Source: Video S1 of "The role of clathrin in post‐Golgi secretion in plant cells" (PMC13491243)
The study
The authors use inducible silencing of CLATHRIN HEAVY CHAIN (CHC), inducible overexpression of AUXILIN-LIKE1, and secretory mutants in Arabidopsis thaliana seedlings to ask what clathrin does in endocytosis and secretion, and whether the two processes are coordinated.

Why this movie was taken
It is the control for the CHC-silencing experiment. The seedling carries the estradiol-inducible artificial microRNA construct XVE»amiCHCa but was not induced. CLC2-GFP (grey) labels clathrin light chain, part of the vesicle coat. Imaging is by TIRF microscopy, which shows the cell surface and a thin layer beneath it, in the early elongation zone of an excised root tip, by the methods from a 7-day-old seedling. In their TIRF images the authors treat small foci as clathrin-coated pits at the plasma membrane and larger objects as trans-Golgi network. Single panel; 100 frames, 1 s apart, 200 ms exposure; printed clock in mm:ss, 00:01 to 01:40. No scale bar is given.

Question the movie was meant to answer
How is CLC2-GFP distributed at and near the cell surface without induction, and how do its signals behave over time?

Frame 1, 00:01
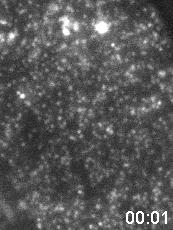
Epidermal cells of the root's early elongation zone are expanding, so they must deliver new membrane and wall material to the surface while retrieving membrane and proteins by endocytosis. Clathrin serves the retrieval: three heavy chains and their light chains form triskelia, which adaptors such as TPLATE and AP-2 recruit to the plasma membrane, where they assemble a coat around a budding pit. After scission, auxilin-like proteins and HSC70 are thought to strip the coat for reuse. Clathrin also coats the trans-Golgi network (TGN), where its role in secretion is less clear and is what the study tests. Here the amiRNA is not induced, so heavy chain should be at normal levels and CLC2-GFP should report intact coats.

The frame fits that state: CLC2-GFP is gathered into many small, dim foci across the cell surface, probably coated pits at different stages of assembly, over a diffuse haze that may include unassembled cytosolic clathrin. A few much larger, brighter bodies, some clustered, are probably TGN lying close enough to the membrane to be excited. Brightness also depends on depth in TIRF, so dim patches need not mean fewer pits. One frame cannot show turnover; foci that appear and vanish in place, and bodies that travel, would support these identities.

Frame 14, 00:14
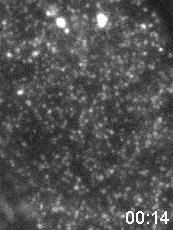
The two clathrin populations are starting to separate by behaviour. The large bodies change within seconds, as expected for mobile TGN: in the clustered group, one body fades by about 00:05, and from about 00:10 another brightens sharply beside a smaller companion that stays visible. Smaller bright bodies near the left edge also shift or appear. Myosin-driven transport along actin, which moves Golgi and other endomembranes in plant cells, probably carries them. Movement toward the membrane, where TIRF excitation is stronger, could explain the brightening without new coat assembly; merging of neighbours is also possible. The brightest body only elongates and shifts by about half its width, so not every TGN is travelling.

The small foci stay dense across the membrane and do not travel. About four in five of the sites occupied in the first 5 s are still occupied some 10 s later, far more than chance overlap would give, while others fade or appear, which fits pits at different stages. Published surface lifetimes of Arabidopsis endocytic sites run from about 10 s on average for clathrin light chain (PMC5401915) to about 45 s for bona fide events (PMC8691179); slow turnover here fits the longer end better, but individual lifetimes cannot be read yet.

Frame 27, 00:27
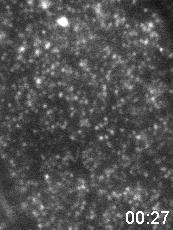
The presumed TGN bodies are proving to be temporary residents near the membrane. The formerly brightest one stretches toward the upper edge from about 00:16, thins to a streak by 00:20 and is nearly gone at 00:24–00:25; a dimmer streak shows at the same site by 00:26–00:27. It has probably sunk partly out of the TIRF field, since no bright fragments are seen leaving, though loss of clathrin could look similar. Its earlier stillness was a pause. Its neighbour stays bright and almost in place while the small companion drops in and out from 00:18 and is lost from 00:20, so TGN bodies in one region behave independently, which argues against a general focus shift or bleaching.

Another clathrin body travels along the surface: a small bright one that lingered near the left edge moves inward from about 00:15, probably covers several of its own widths by 00:22, and then parks. Cytoskeletal transport followed by tethering would explain this; it is a small TGN or a TGN-derived carrier rather than a pit assembled on the spot.

The membrane foci remain dense. Several, including one near the right edge, occupy the same spot at 00:14 and 00:27, as expected for coated pits anchored to the membrane and lasting longer than 13 s. Others come and go, and passing TGN-derived vesicles could contribute to that flicker.

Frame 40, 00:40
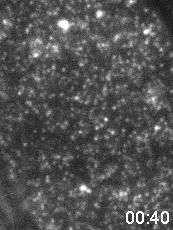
The TGN supply near the membrane keeps turning over, and dwell times clearly differ between bodies. The brightest body has now stayed near the surface for about 30 s, with only slight shifts and changes of outline, so it is probably tethered or stalled. Near it, one body at the upper edge is lost after about 00:33. Where the first bright body had thinned to a streak, a body condenses again from about 00:32, is compact by 00:36 and drifts inward, so the same TGN may have dipped and returned, though a newcomer could have taken its place. In the lower part of the field, a body with a small companion flashes at 00:28, brightens by 00:36 where weaker foci lay before, dims at 00:38 and brightens again. Small movements in depth could cause this, as could clathrin recruitment or a budding fragment.

The small body that had travelled in from the left edge holds its parking place through 00:35, then weakens and is dim by 00:40. Having arrived by lateral movement, it is probably a parked TGN or carrier sinking from the excited layer rather than a pit pinching off. A cluster of membrane foci nearer the centre keeps its arrangement, so pit loss is not synchronous: each site seems to run its own cycle while overall density holds.

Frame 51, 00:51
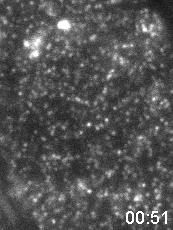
TGN material is gathering near the membrane in some places while leaving others. Below the long-resident brightest body, a presumed TGN body strengthens from about 00:43 and flares into a broad mass by 00:47, which resolves into several bright parts with surrounding haze by 00:51. Several TGN bodies probably moved into the excited layer together; fragmentation of one body or added clathrin is also possible. Near the upper right edge, one bright body gives way to a rounded group of foci and haze, perhaps a TGN cluster approaching the membrane. The body that had condensed near the upper edge keeps drifting inward, dims at 00:44, is sharp again at 00:46 and spreads into haze by 00:48, so bodies brighten and fade at the same moment and this is not a field-wide focus change.

The parked body in the upper-left region, dim at 00:40, is bright again at 00:42 and gone by 00:45. A return of that kind fits bobbing in depth better than a coat being stripped.

In the lower field, the larger body fades to haze from 00:42, but its companion stays as a sharp focus through 00:51. That makes my earlier suggestion of a budding fragment less likely: it may be a coated pit beneath which a TGN body passed. A central focus also persists, whereas another shines for only about 2–3 s, brief enough to suggest a passing vesicle or an aborted pit.

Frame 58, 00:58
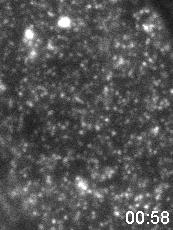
The TGN material gathered below the long-resident body is being rearranged rather than building up. Its several parts resolve into two bodies by 00:52–00:53, soften into haze by 00:57, and by 00:58 the upper part is compact and bright again, slightly displaced, while the lower has weakened. A change within one second is faster than I would expect for clathrin assembling on a whole TGN, so movement in depth, or a neighbour arriving, is more likely. The long-resident body barely changes, ruling out a general focus shift.

In the lower field, the TGN body that had faded brightens again in the same place, at 00:52 and from 00:55, so it was probably hovering at the edge of the excited layer. Its companion stays sharp until about 00:56, then weakens by 00:58. Some 20 s at one spot suits a coated pit, perhaps now internalising or uncoating. Nearer the centre, one bright focus is lost after 00:51 while neighbours hold position to 00:58, so membrane turnover remains unsynchronised.

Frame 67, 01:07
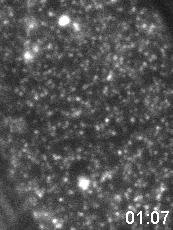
TGN bodies are seen travelling along the cell surface as well as in depth, here fast enough to follow second by second. One bright body, glimpsed at the left edge from 00:57 and clearly inside by 01:02–01:03, moves inward and downward by roughly its own width each second while dimming through 01:05, and by 01:07 only a diffuse patch lies farther along that path. It was probably carried past by actomyosin and sank away from the membrane, although the last step is inferred.

In the upper-left group, the lower body blurs away by 01:01 and sharpens again by 01:04, whereas the upper one stays until 01:05 and is nearly lost by 01:07. Both are bright at 01:04–01:05, so this is not one body hopping between sites. The long-resident body, now there for nearly a minute, gains a small bright neighbour by 01:07, where haze had been gathering; it is either a new arrival or a budded fragment. The lower-field body becomes compact and bright in place.

Near the centre, four membrane foci keep the same arrangement from 00:58 to 01:07 while others nearby appear or vanish, as expected for anchored coated pits on independent cycles.

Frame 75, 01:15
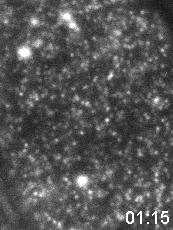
The TGN body that had sat near the membrane for about a minute, longer than any other so far, is now losing its compact form. It stays bright to 01:12, then by 01:14 separates into several parts with haze, and by 01:15 is a weaker, elongated pair with its neighbour. The TGN may be fragmenting or remodelling, but tilting or sinking, or overlap with another body, could look the same. In this root zone, clathrin-bearing portions of the TGN are known to detach and fragment (PMC7997971), so a true split is plausible though not shown. The upper-left bodies stay bright meanwhile, so focus is not drifting overall. The upper of these, nearly lost at 01:07, is back by 01:08 and had probably only dipped out of the excited layer; the lower shifts slightly outward and brightens.

Left of the steady lower-field body, CLC2-GFP gathers into an arc of patches at 01:11–01:12 and fades to haze with small foci by 01:15, probably TGN material passing close to the membrane.

One central membrane focus holds its spot throughout, as an anchored pit should, whereas another flashes only around 01:08, more like a passing vesicle or aborted pit.

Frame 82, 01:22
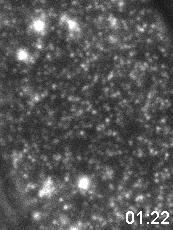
The TGN near the membrane is being partly replaced rather than run down. In the pair left where the long-resident body sat, the outer part dims from 01:17 and is faint by 01:21, while the inner stays bright. Separate bodies, one sinking, explain this more simply than general TGN breakdown, though a departing fragment remains possible.

In the upper-left group, the upper body softens to haze by 01:16–01:17, then a compact, brighter body condenses nearby over 01:20–01:22, either the same one returning or a newcomer. Left of the steady lower-field body, small foci and haze gather into an irregular bright mass from 01:19, perhaps clustered or tubulated TGN. Nearer the upper right, a smaller body creeps outward from 01:16 to 01:19 before blurring, probably cytoskeletal transport.

Several central membrane foci, including an elongated one that may be two adjoining pits, keep their places throughout, so the anchored and mobile clathrin pools remain distinct.

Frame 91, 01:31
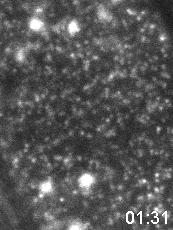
TGN material can regain a compact form within seconds. The irregular mass left of the steady lower-field body weakens at 01:23, shows two parts at 01:25 and becomes one compact body by 01:26–01:27, which lasts to 01:31. Separate TGN bodies may have merged or aligned in depth, or one may have reoriented; this makes the tubulated or clustered form suggested earlier look transient, and gives no sign of lasting breakdown. Below these two, a further bright body that had only flickered at the bottom edge is established there from about 01:26, so this part of the cell is gaining TGN at the surface.

Other TGN bodies seem to be leaving the excited layer: the lower one in the upper-left group dims unevenly from 01:25 and is weak by 01:31, while a small body nearer the upper right sharpens by 01:25, then shifts and becomes a diffuse patch, probably sinking. The two uppermost bright bodies persist, so exchange is local.

The elongated membrane focus near the centre holds its place to 01:30 but is weak at 01:31, as pits nearing uncoating might be. A focus near the right edge is bright at 01:29, absent at 01:30 and bright again at 01:31, too unsteady for a growing coat and more like a vesicle bobbing near the membrane.

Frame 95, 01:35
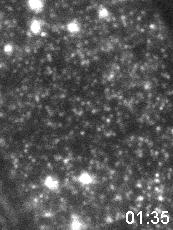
TGN bodies are gathering at the membrane again, and two that seemed to be leaving are bright once more, so their fading at 01:31 was not a steady departure. The lower body of the upper-left group is still diffuse at 01:32, then a compact body sits about one body-width farther outward at 01:33 and stays there. A quick step along the cytoskeleton followed by a pause would explain this, though a newcomer could have replaced it. Nearer the upper right, the diffuse patch stretches and then condenses almost in place by 01:34, as if rising back into the excited layer. Another body brightens at the top edge, and the one at the bottom edge keeps enlarging.

In the lower field, the steady body shows a short tail at 01:34 that is gone a second later. Its neighbour has a small companion at 01:34 and looks two-lobed at 01:35. Budding, docking or chance overlap could each produce these shapes.

Several central foci, probably coated pits, hold position throughout, and the elongated one that was weak at 01:31 is bright again by 01:33, so its dimming did not mark final uncoating. Toward the lower right, four or so foci stand in a straight, closely spaced row and hold their order; pits may be anchored along a shared cortical structure, though nothing here labels one.

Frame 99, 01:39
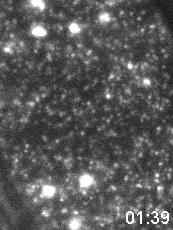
The TGN bodies are still moving and changing shape near the membrane. The two-lobed one in the lower field narrows at 01:36, then becomes a single rounded body by 01:39 while creeping downward by more than half its width, away from its steadier neighbour. No bright fragment is seen leaving, which weakens the budding reading; lobes of one TGN, or two bodies, coming together in view fit better. In the upper-left group, it is now the upper body that moves: it jumps inward by over half its width at 01:36, springs partly back and turns from upright to sideways elongation by 01:39, suggesting a tethered TGN being tugged or reoriented. The lower one, near the left edge, weakens into a smaller focus with haze, probably sinking.

Toward the right of centre, one focus sharpens gradually by 01:39, whereas another appears within a second, too fast for typical pit assembly and more like an arriving vesicle or small TGN. An isolated central focus stays fixed throughout. Near the end, dense anchored foci, probably pits, and exchanging TGN bodies still coexist, with no sign of clathrin depletion in this uninduced cell.

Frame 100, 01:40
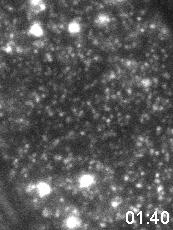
TGN bodies keep moving independently into the last second. The one left of the steady lower-field body shifts outward by nearly half its width and becomes angular, while its neighbour holds its place. In the upper-left group, the upper body loses its sideways elongation, which fits a tethered TGN being reoriented, and the one at the top edge resolves into several parts, so it was probably a cluster. The bottom-edge body stays bright.

The focus right of centre that appeared within a second is now reduced to haze, strengthening the case for a passing vesicle or small TGN rather than a pit. Its gradually sharpened neighbour also blurs, while another focus appears abruptly in the lower field. A fixed focus near the centre persists.

Without induction, CLC2-GFP therefore marks two pools to the end: dense membrane foci, probably pits, whose sites are lost and gained independently but slowly, and mobile TGN sampling the surface. A single control cannot show whether the two are coordinated.

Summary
Expanding root epidermal cells balance secretion against endocytosis, and clathrin coats form on both the plasma membrane and the TGN. Here CLC2-GFP marks two populations. Dense small foci, probably coated pits, cover the membrane from 00:01 to 01:40. They creep together by only about one focus-width over the movie, as anchored structures should. Sites are lost and gained locally and without synchrony, but slowly: of those occupied in the first 5 s, about six in ten are still occupied 25 s later and about a quarter at the end, where chance would give under one in ten. Density holds without obvious depletion.

Larger, brighter bodies, probably TGN or clathrin-bearing clusters released from it (PMC7997971), visit the membrane and leave independently. The first brightest one thins to a streak by 00:20 and almost vanishes at 00:24–00:25; a body condenses at the same site from 00:32. Another stays from about 00:10 until it loses its compact form at 01:14–01:15. A small one probably travels in from the left edge at 00:15–00:22, parks and is gone by 00:45; a larger one crosses at 01:02–01:07 by about its own width each second. A diffuse mass in the lower field becomes compact by 01:27, and a body establishes itself at the bottom edge from 01:26. Actomyosin transport and movement in depth probably explain most of this, although fusion, fragmentation or changing clathrin load cannot be excluded.

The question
The movie answers the question partly. It clearly shows the uninduced distribution: dense, small membrane foci with sparse, larger bodies over diffuse signal, visible at 00:01, 00:40, 01:07 and 01:40. It also shows distinct behaviours: foci that hold their place (00:58–01:07) and bodies that leave, travel or change shape (00:16–00:25, 01:02–01:07, 01:23–01:27). The induced companion movie, by the same threshold, has only about a sixth as many small foci over a more diffuse signal, which supports clathrin heavy chain being needed for them; this is one cell each, with brightness scaling not known to match. Identities rest on size and behaviour, because no TGN or second pit marker is present. Crowding allows site persistence to be measured but not single-coat lifetimes. Scission, uncoating, cargo uptake and secretion are not seen, and any coordination between endocytosis and secretion needs cargo assays.

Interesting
1. The area of very bright bodies falls about threefold from 00:01 to 00:26, then rises, ending three- to fourfold larger at 01:31–01:40 than at 00:40; their number rises less, from about six to nine. TGN may be gathering and lingering there. The early fall argues against a simple cumulative response to illumination, and the steady sharpness of the foci against gross focus drift; chance remains possible. Confidence: high for the change, low for its cause. Test: more cells, varied light doses, and a TGN marker with an independent membrane marker.

2. Some TGN bodies linger for about a minute (00:10–01:12) while others leave within seconds. Tethering at secretory sites is possible, as is chance stalling. Confidence: high for differing dwell times, low for tethering. Test: image with exocyst subunits and secretory cargo, then disrupt actin.

3. More than one in ten of the starting foci sites stay occupied in every 5-s window to the end, many times more than chance predicts. That outlasts the roughly 10 s average (PMC5401915) or 45 s (PMC8691179) reported for endocytic sites, so these are either long-lived coats or hotspots where pits form repeatedly; some dim briefly and return (01:31–01:33). Confidence: high for persistent sites, low for which explanation. Test: track with TPLATE or AP-2 as a second marker and ask whether each site shows one long coat or repeated recruitment.

